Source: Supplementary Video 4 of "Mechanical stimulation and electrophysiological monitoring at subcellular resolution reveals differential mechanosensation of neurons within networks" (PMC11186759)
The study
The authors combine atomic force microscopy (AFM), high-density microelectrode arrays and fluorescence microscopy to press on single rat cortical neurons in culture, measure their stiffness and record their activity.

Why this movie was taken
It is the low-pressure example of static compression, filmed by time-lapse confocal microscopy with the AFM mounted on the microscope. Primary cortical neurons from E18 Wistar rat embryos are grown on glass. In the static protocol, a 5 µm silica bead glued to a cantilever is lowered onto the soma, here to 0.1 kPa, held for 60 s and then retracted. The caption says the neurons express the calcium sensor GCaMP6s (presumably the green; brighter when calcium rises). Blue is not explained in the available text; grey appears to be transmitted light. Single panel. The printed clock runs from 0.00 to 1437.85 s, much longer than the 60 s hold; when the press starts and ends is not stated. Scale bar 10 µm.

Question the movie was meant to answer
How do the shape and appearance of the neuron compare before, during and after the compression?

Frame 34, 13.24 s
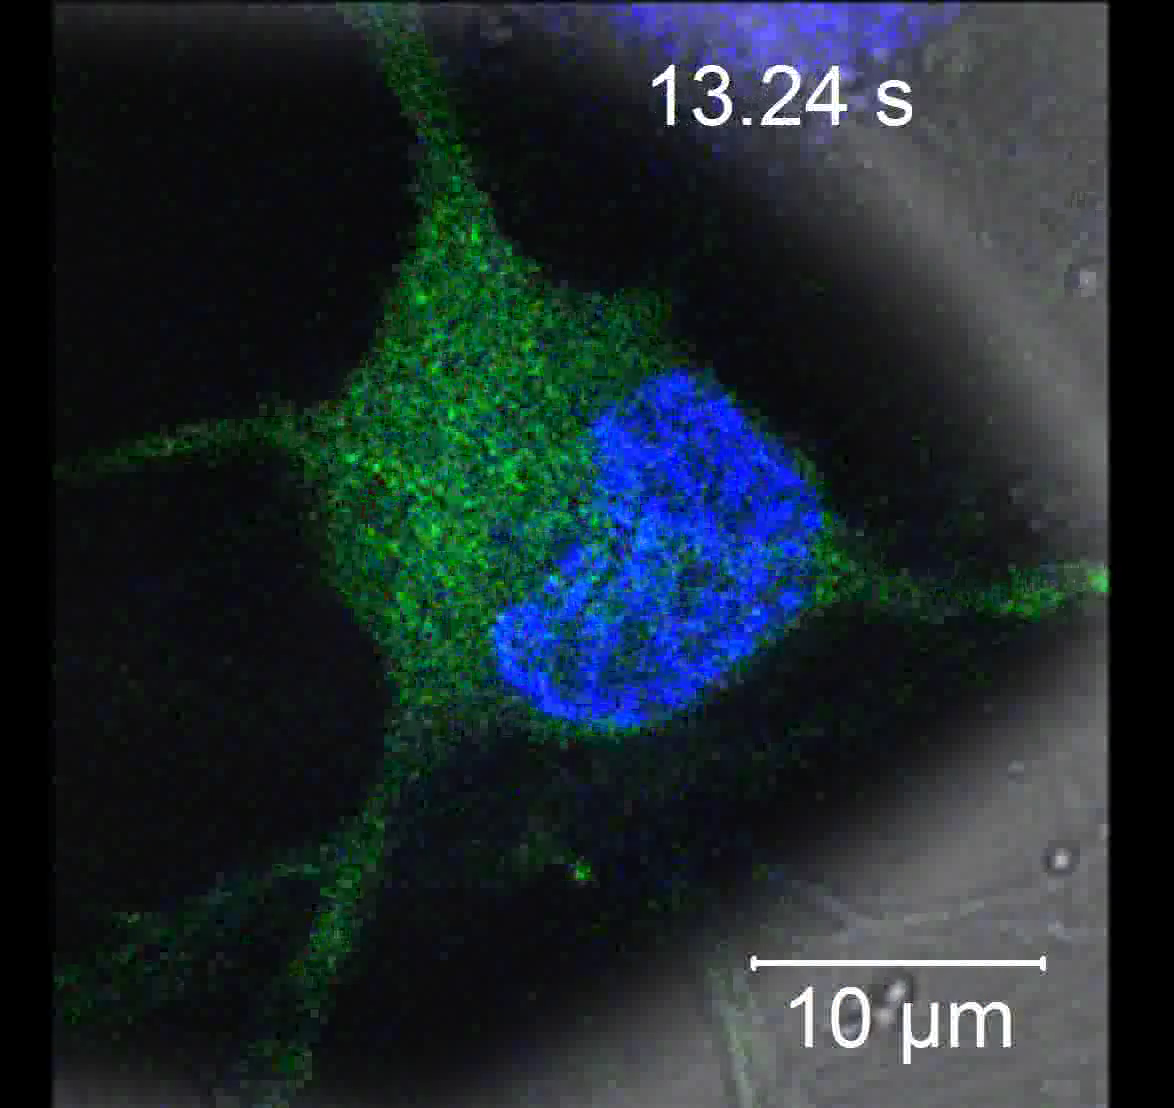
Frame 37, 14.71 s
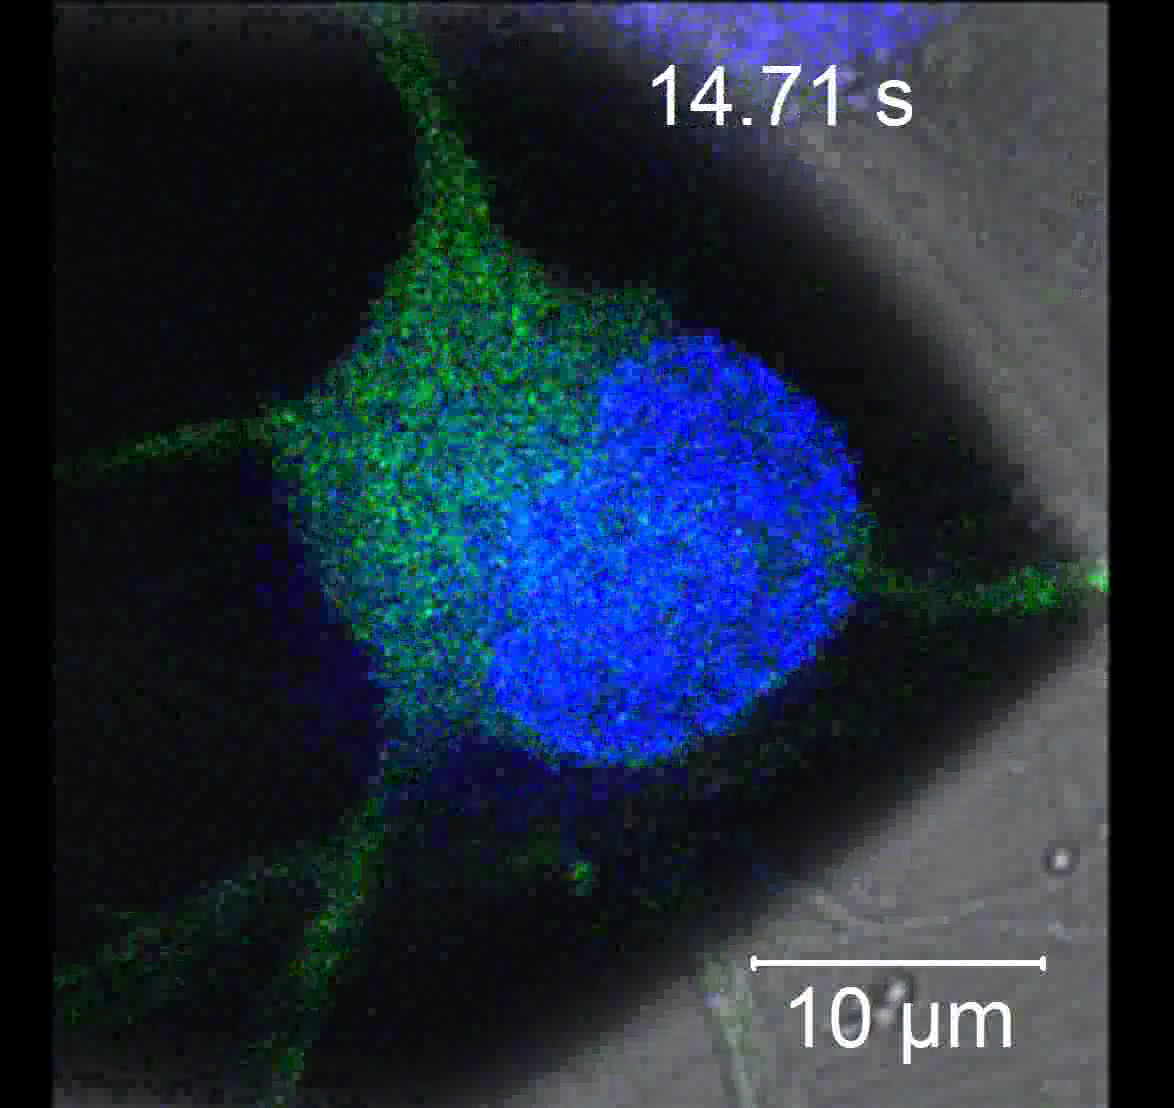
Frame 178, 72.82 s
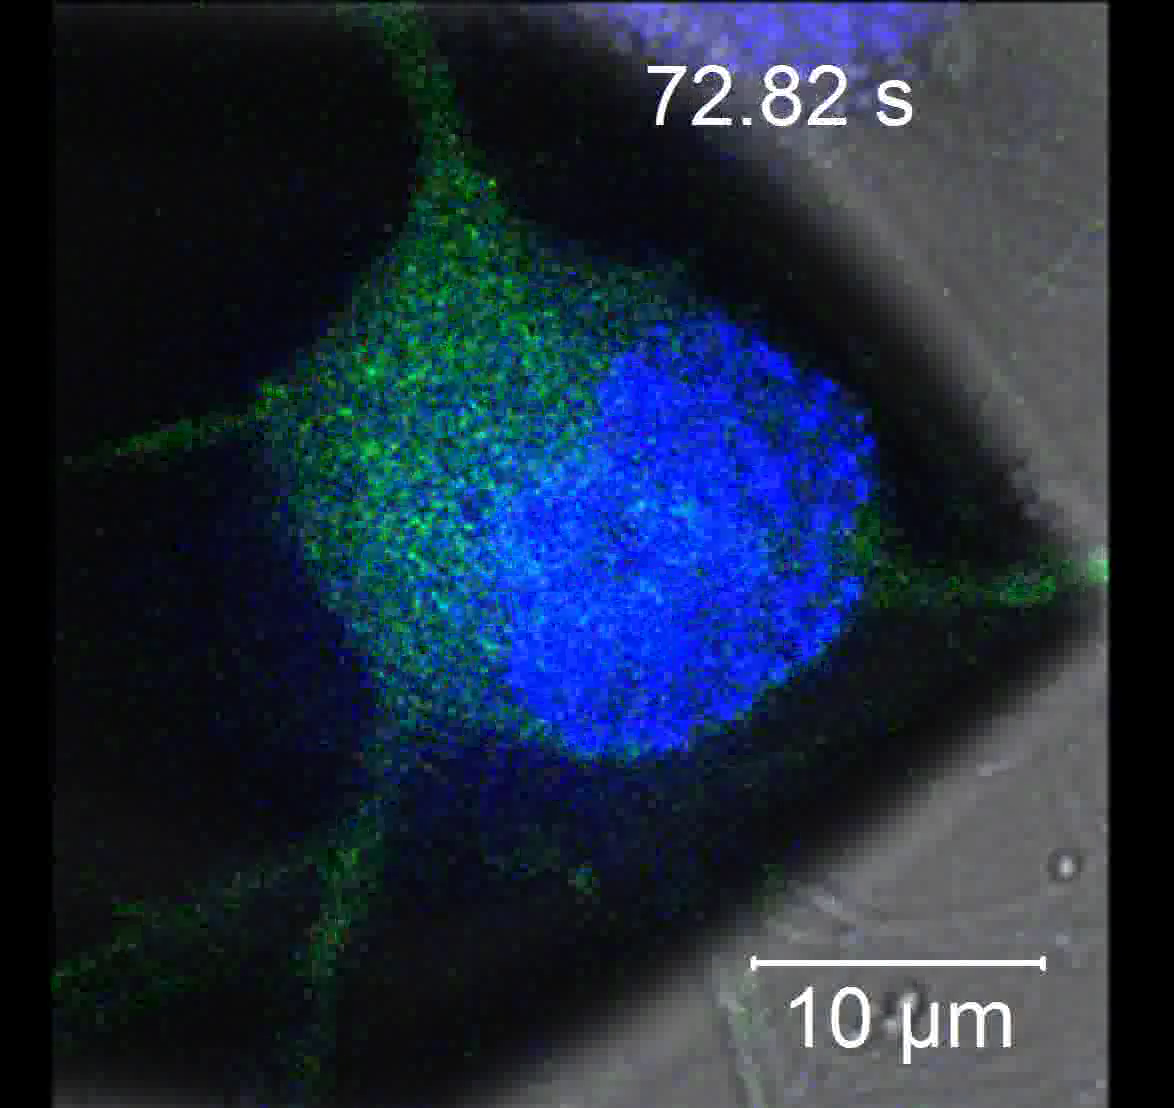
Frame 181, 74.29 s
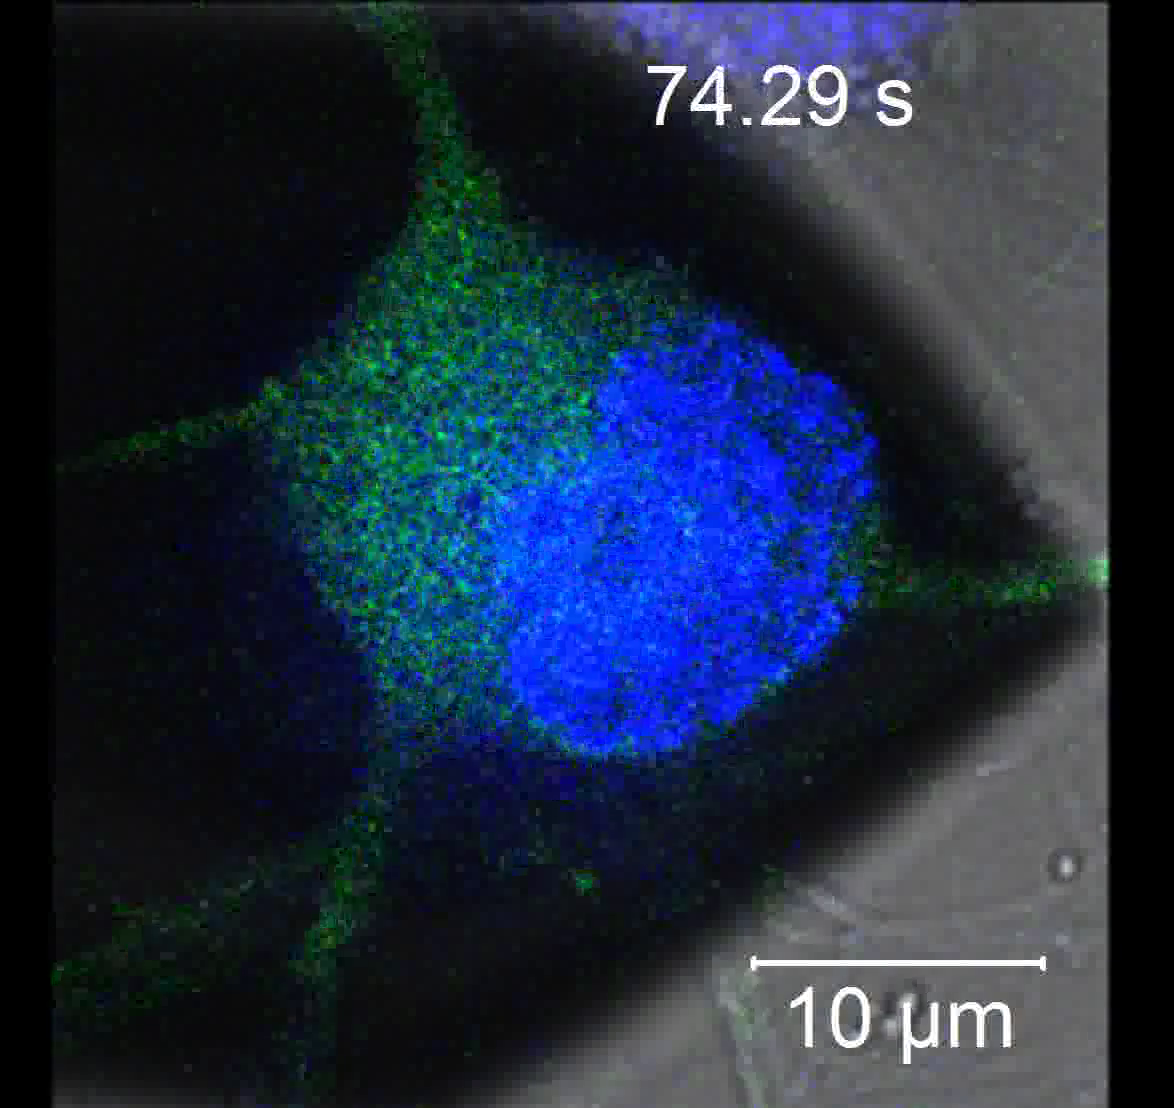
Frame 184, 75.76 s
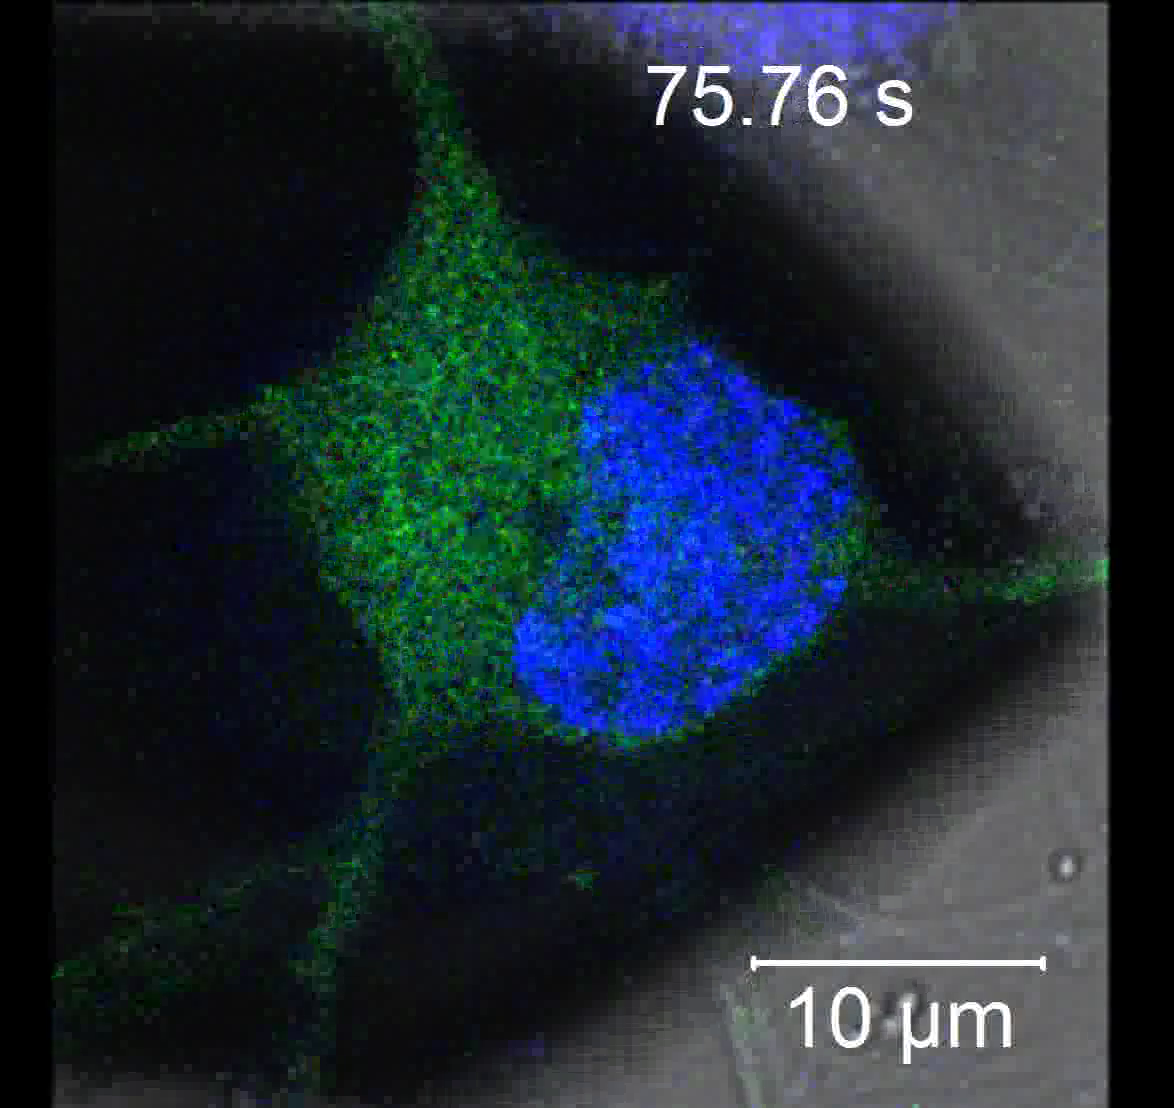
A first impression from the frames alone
A single 60 s press at nominal 0.1 kPa leaves a nuclear shape change that lasts about 23 minutes. Seen: the nucleus is compact and deeply notched before the press (about 11 x 12 µm). Afterwards it stays near 11.5 x 13.2 µm with a notch about half as deep, unchanged from about 190 s to the end. Known: isolated nuclei recover a large part of their shape elastically, with a slower viscous part. Inference: a set that stops relaxing after about a minute and then holds for more than 20 minutes looks like a switch to a second stable shape, for example an unfolded envelope wrinkle or a rearranged perinuclear cytoskeleton, rather than slow creep. The main alternative is that the focal plane settled at a different level on release.

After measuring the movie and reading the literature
Pressed neuron's nucleus stays wider after release
In one filmed rat neuron, the nucleus sprang most of the way back after a one-minute press but stayed about 17% larger in the imaged plane and less notched for over 20 minutes; a second pressed neuron kept a smaller enlargement, 3-10% depending on method, for the three minutes it was filmed.

Three needed tests cannot be run on these files: nuclear height and volume, a mock approach without contact, and repeat presses. The claim is therefore limited to one focal plane, with one cell followed for over 20 minutes.

In that cell the notched nucleus covers 84 µm² before contact. The press lasts about 60 s. On release most of the enlargement goes within a second, leaving 101 µm², which drifts to 98.7 µm² and holds. The gain of about 17% appears at every threshold tried and is still present at 1400 s, although the display changes at 281 s.

The first reader's notch account needs correcting. At the main threshold the notch is as deep just after release as before (2.56 against 2.39 µm) and then shallows to 1.3 µm with a time constant of 10-17 s. Lower thresholds put part of the loss at release itself, so this timing is uncertain.

Is it a different slice? The neighbouring nucleus shows no step. The chromatin pattern before can be warped smoothly onto the pattern at 200 s with correlation 0.84; 22 rotated or mirrored nulls reach at most 0.53, and replicates give 0.98. Much of the same slice is seen, deformed. Some tilt or settling remains possible, because the match is incomplete and the nucleus stays displaced.

Other movies give limited support. In the other static press, outlines give about +10% in nuclear area near the end, but a patch fit gives only +3.4%, and its earlier fit failed. After a brief press in a third cell the change is under 2%. Cell, dye and pressure differ among these, so hold time is not isolated as the cause.

I favour ordinary incomplete recovery. A switch to a second stable shape is untested: smooth decay with a remainder is what a viscous or plastic element also gives. The nominal pressure is doubtful, since a 1.7-2.1-fold nuclear area does not fit a 0.88 µm indentation, though blue haze inflates it.

The source paper measures soma diameter during compression and reports no blebbing or injury; Fig. 5 and Supplementary Figs. 4 and 11 contain no nuclear measurement after release. Lasting nuclear shape change is known in other cells. The nearest AFM study found no lasting change in nuclear height. What is left as new is a single neuronal example with a long plateau, worth a z-stack rather than a strong claim.

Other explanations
1. Nucleus pushed or tilted to another height, so the fixed plane cuts a larger section (about 18% as main cause; probably a contributor). For: centroid shift about 0.4-0.6 µm in Video 4 and about 1.1 µm in Video 3; texture below replicate similarity. Against: texture match far above 22 nulls. A thick optical section could weaken this test.

2. Stage focus drift (about 3%). Against: neighbour unchanged at press and release, Video 3 neurites unchanged. The neighbour's sensitivity to focus was not calibrated.

3. Switch to a second stable shape (about 5%). For: plateau to the end of the file. Against: smooth decays with a remainder are what ordinary viscous or plastic elements give; the notch closes mainly after release at the main threshold, though lower thresholds disagree. Needs repeat presses; cannot be run here.

4. Brightness or threshold artefact (about 2%). Against: plateau blue unchanged, 179 to 183, and all thresholds agree on the gain.

Caution: a 1.7-2.1-fold nuclear area during the press is hard to square with the stated 0.88 µm indentation at 0.1 kPa, so the true load may differ from nominal; blue haze also inflates the figure.

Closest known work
PMC5784156 (opened): nearest experiment. Side-view AFM compression of a cell with the nucleus imaged; no measurable change in nuclear or cytoplasmic height after retraction. Same: AFM press and nucleus. Differs: opposite outcome, height measured rather than area.

PMC8730821 (opened): nearest idea. Nuclei irreversibly shaped by viscous stresses, losing excess-envelope folds on flattening. Differs: spreading or migrating cells.

PMC7175345 (opened): micropipette aspiration with elastic and plastic parts of nuclear response; fibroblasts with actin removed.

PMC7577492 (opened): plastic nuclear deformation in confined migration.

PMC4377573 (abstract only): cortical neuron cell bodies soft and solid-like; nucleus not addressed there.

Searches 19-21, 25, 26, 31-35 found no report for a pressed neuron. Left as new: one neuronal example with a 20-minute plateau.

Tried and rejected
A check returned nothing and was redone at half resolution. Single-frame notch depth was too noisy. Video 3 outlines in checks cut wrongly or were noisy; a check replaced them, and its values during the press trace the bead dimple and are not used. Video 2 outlines failed and were replaced by a patch fit. The Video 3 patch fit at 110 s was poor (0.85) and is not relied on, but it did not support the outline. Soma area in Video 4 depends on method (209 to 232 µm² in a check, no change), so whether the soma is also set is unknown. A bead dent as cause of the deep early notch is undecided: green there stayed at 0.70-0.72 of cytoplasm.

